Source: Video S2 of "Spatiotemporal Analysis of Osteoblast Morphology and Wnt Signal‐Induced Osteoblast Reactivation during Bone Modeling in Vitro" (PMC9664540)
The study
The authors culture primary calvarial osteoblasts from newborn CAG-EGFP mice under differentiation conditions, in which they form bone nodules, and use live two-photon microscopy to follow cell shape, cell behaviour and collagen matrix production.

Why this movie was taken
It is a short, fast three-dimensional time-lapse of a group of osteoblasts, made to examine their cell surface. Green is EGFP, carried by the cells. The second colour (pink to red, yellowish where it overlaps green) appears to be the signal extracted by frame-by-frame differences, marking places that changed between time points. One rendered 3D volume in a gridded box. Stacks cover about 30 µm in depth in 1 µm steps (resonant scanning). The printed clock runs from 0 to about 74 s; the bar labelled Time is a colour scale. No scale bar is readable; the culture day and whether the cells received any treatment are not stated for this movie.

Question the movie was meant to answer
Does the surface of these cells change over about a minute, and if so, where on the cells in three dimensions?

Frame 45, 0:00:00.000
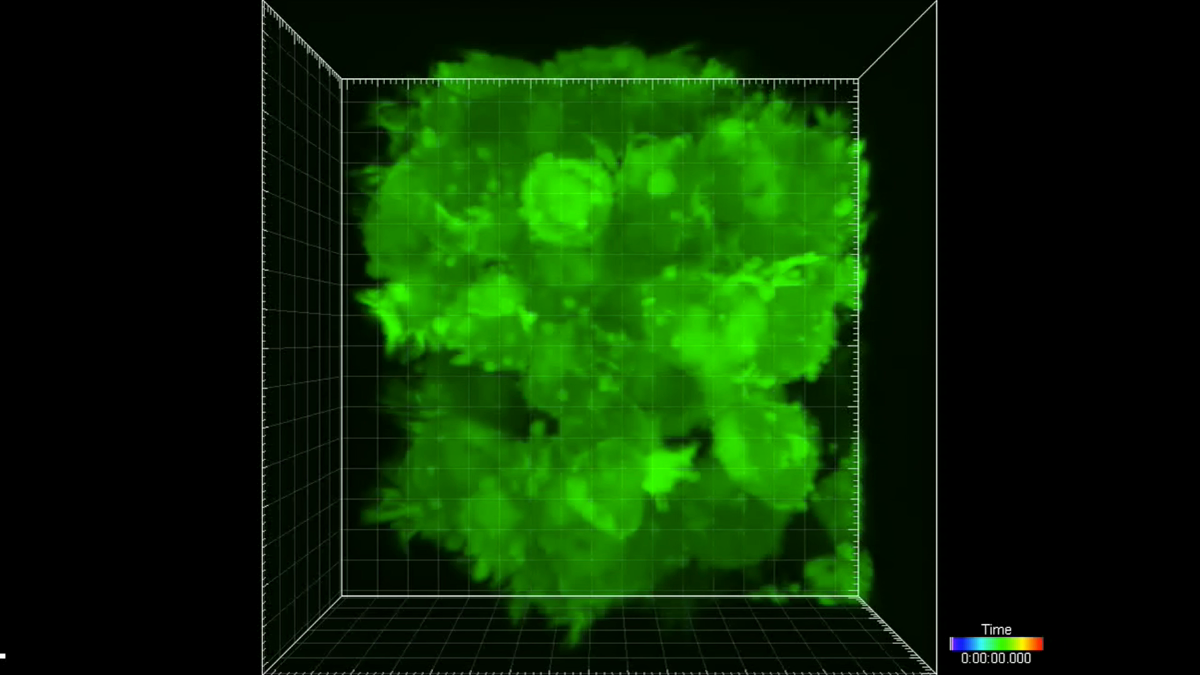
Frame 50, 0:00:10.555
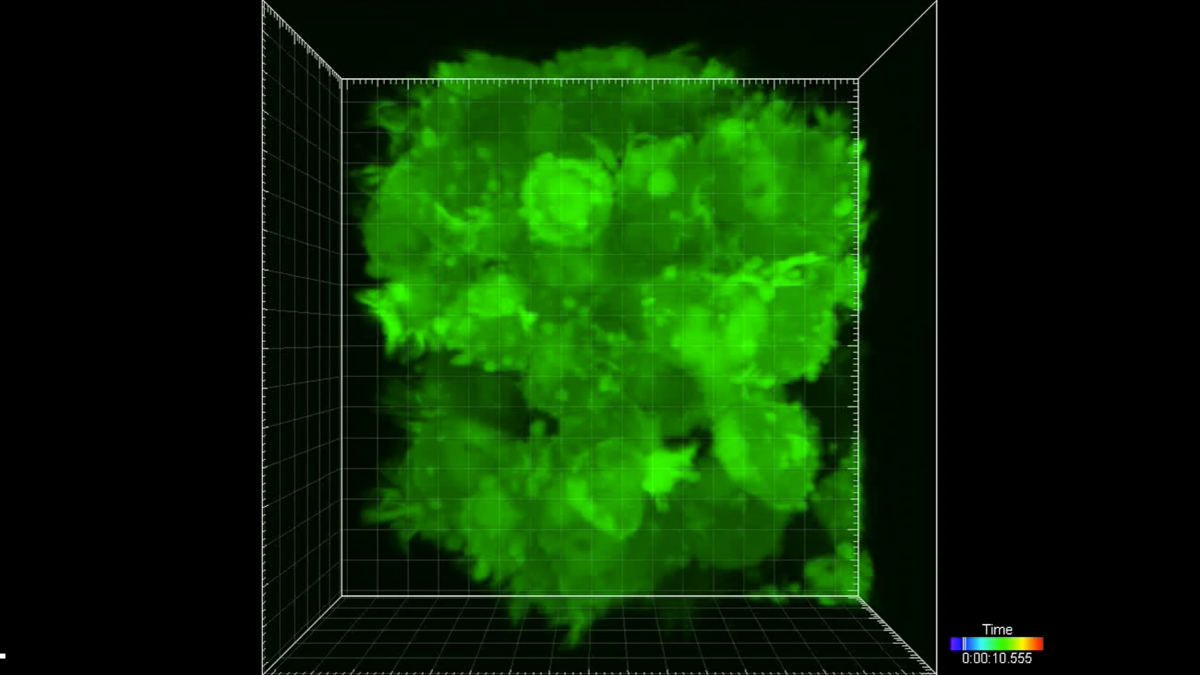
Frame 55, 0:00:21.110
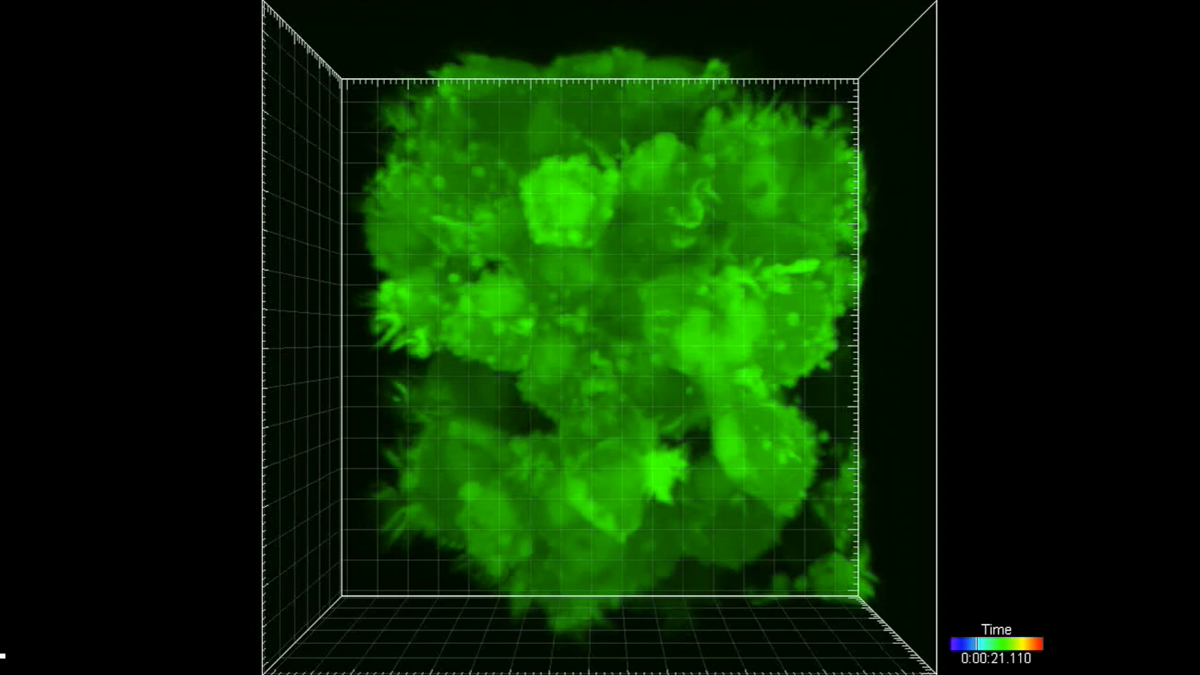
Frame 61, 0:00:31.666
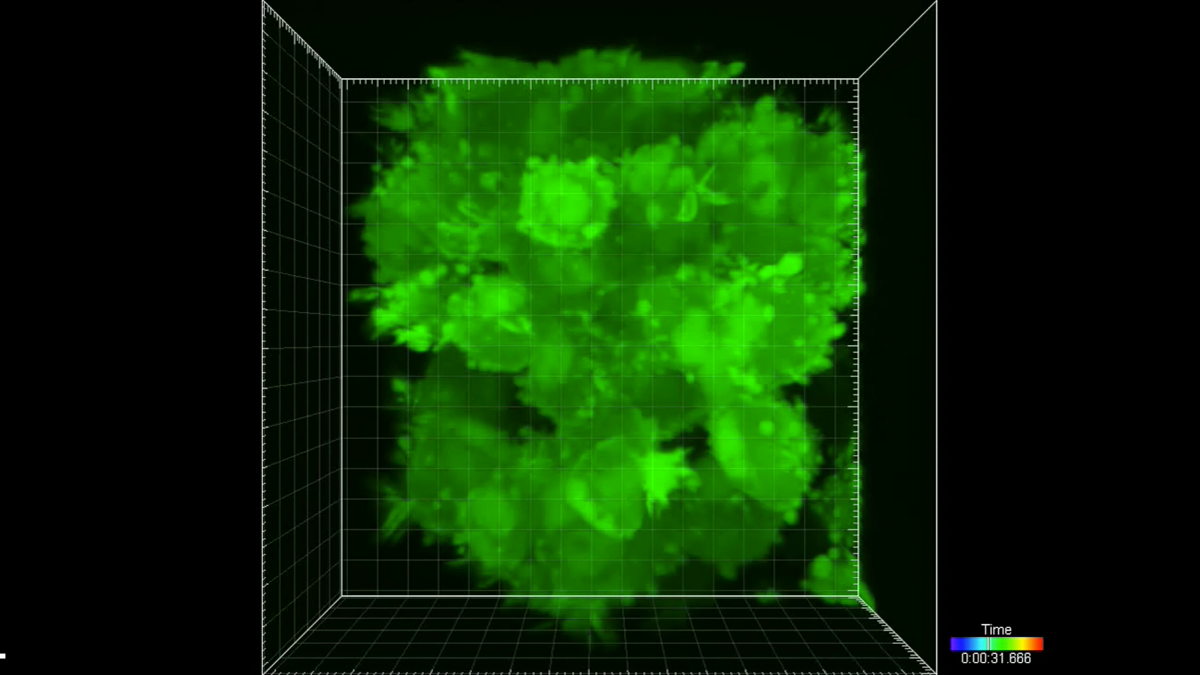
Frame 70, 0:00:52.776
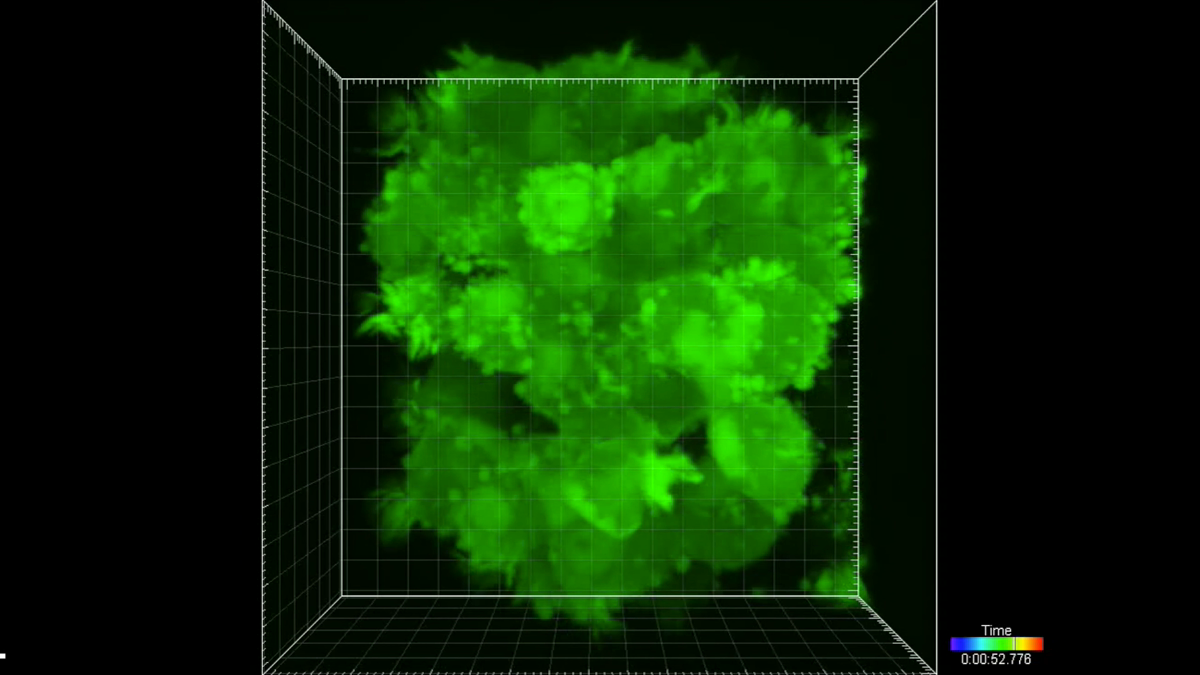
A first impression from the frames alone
One patch of a smooth cell makes S-folds, a closed loop, fans, a branched ridge and crescents in succession. In the frames, this patch carries a different folded form in every volume: a faint curve, an S, a looped fold with spurs, a fan, a short tufted ridge, a branched ridge, then a bent crescent. Much of the same cell face around it stays dark in the change signal. Knob sites usually change within a volume or two, but this site lasts the whole 74 s. Inference: it is a stable signalling or cortical domain driving repeated dorsal ruffling. The closed loop (frames 59-61) resembles a macropinocytic cup, which would suggest fluid or matrix-fragment uptake, though no uptake is shown.

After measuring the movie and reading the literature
A patch between bone cells keeps ruffling
In a 74-second 3D movie of bone-forming cells, one small spot near where two cells seem to meet carries a reshaping membrane fold in 7 of 7 snapshots while the cell face beside it stays still, but other spots are just as restless, and neither the cause nor any uptake of fluid can be seen.

Limits first: this movie has no actin label, no marker of single cells, no signalling reporter and no fluid dye, so whether the structure is an actin ruffle, what keeps it in place and whether it takes anything up are untested. There is one patch, in one movie.

What is seen is solid. The file holds only seven independent volumes about 10.6 s apart, shown as green, change signal and merge. In 7 of 7 the patch bears a thin form: forked curve, S, hollow tongue with spurs, fan, ridge, branched ridge, bent crescent. Outlines agree 96-99% within a volume but 25% between neighbouring volumes, with drift no more than half a pixel. The change signal fills 22-62% of the patch every time; on the cell face just to the right it is zero in 7 of 7. Frame 82 repeats volume six.

Several results narrow the claim. The patch has the highest mean change of 98 areas compared, but it was picked for being active, and 6 of 97 other tiles are as unresting. A ridge, a tuft, the left edge and the rounded cell reshape at similar rates. It sits beside a brightness step between what look like two cell bodies, so a margin is at least as likely as a smooth upper surface. An automatic shape test could not tell it from bleb clusters, and neighbouring volumes resemble each other in the still face too, so I cannot say whether this is one sheet deforming or several folds in turn.

The best reading, about 65%, is a persistent ruffle, a sheet of membrane that keeps bending at one place. Overlapping blebs are the main rival. A signalling domain would explain the persistence, but so would a cell margin. The 'closed loop' is a shallow hollow in two volumes that becomes a solid ridge; no vesicle follows. A contaminating macrophage is not excluded, although an inhibitor against these was added.

The paper describes only blebs, lasting about 27 s; Figure 4 does not resolve the patch, and Figure 3 and supplementary Figure S7a-c show no such fold. Ruffles on osteoblastic cells are known, as are dorsal ruffles recurring at one position and ruffles that close into vesicles. What is left as new is small: one site in a crowded bone-forming culture reshaping about every 10 s, and the inference that a difference map would count such folds as blebs.

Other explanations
1. Blebs overlapping or seen edge-on in projection, about 20%: the paper calls all this signal blebs, round knobs sit beside the patch, and the shape test does not exclude it. Against: S, tongue and fan outlines by eye.
2. Other or undecided (contact protrusion, debris, distortion during stack acquisition), about 12%; pure display or compression artefact under 3% (drift at most 0.5 px, within-volume overlap 0.96-0.99).
The following are not exclusive of a ruffle. 3. Stable cortical signalling domain driving repeated dorsal ruffling (first reader), about 15%: persistence fits, but there is no reporter, 74 s is short, and a cell margin would localise it equally.
4. Macropinocytic cup that closes, about 7%: shallow hollow in two volumes, then a solid ridge, no vesicle.
5. A ruffling contaminating macrophage, about 7%: CAG-EGFP marks all cells; a cFMS inhibitor was added to suppress these. Not excluded.

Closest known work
Nearest opened: PMC7961864 (passages): osteoblastic cells, including living MG-63-type cultures, have dynamic, often twisted sheet-like ruffles by ion-conductance microscopy. Same kind of structure; differs in isolated cells on flat substrates and 68 min per image, too slow to follow shape. 
PMC4289068 (passages): fibroblast circular dorsal ruffles reappear at one position in small regions, recovery as short as one minute. Same: site persistence. Differs: rings, slower, not osteoblasts.
PMC8355319 (passages): macrophage ruffles fold, collide and seal into macropinosomes in 3D; closure shown there, not here.
PMC8042924 (passages): continuous local Rac1 activation keeps curved dorsal sheets going; site imposed by light.
Abstract only: PMC5902610, PMC5813501 and PMC6304742: recurrent polarised dorsal ruffles; PIP3/Ras patches under cups.
Left as new: one example of a site reshaping about every 10 s in a crowded bone-nodule culture.

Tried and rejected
Uniqueness: rejected. Automatic fold-versus-bleb shape test: failed its negative controls. One continuous sheet inferred from time order: not specific, the still face gives the same result. Eighth form in frame 82: a repeat of volume 6. Closure into a vesicle: not seen. Periodicity: not attempted with 7 points. Absolute size: no usable scale bar. Controls that worked: still face 0.00 against blebbing rounded cell 0.16-0.56 in change signal; within-volume overlap. Clock crops gave nothing readable.

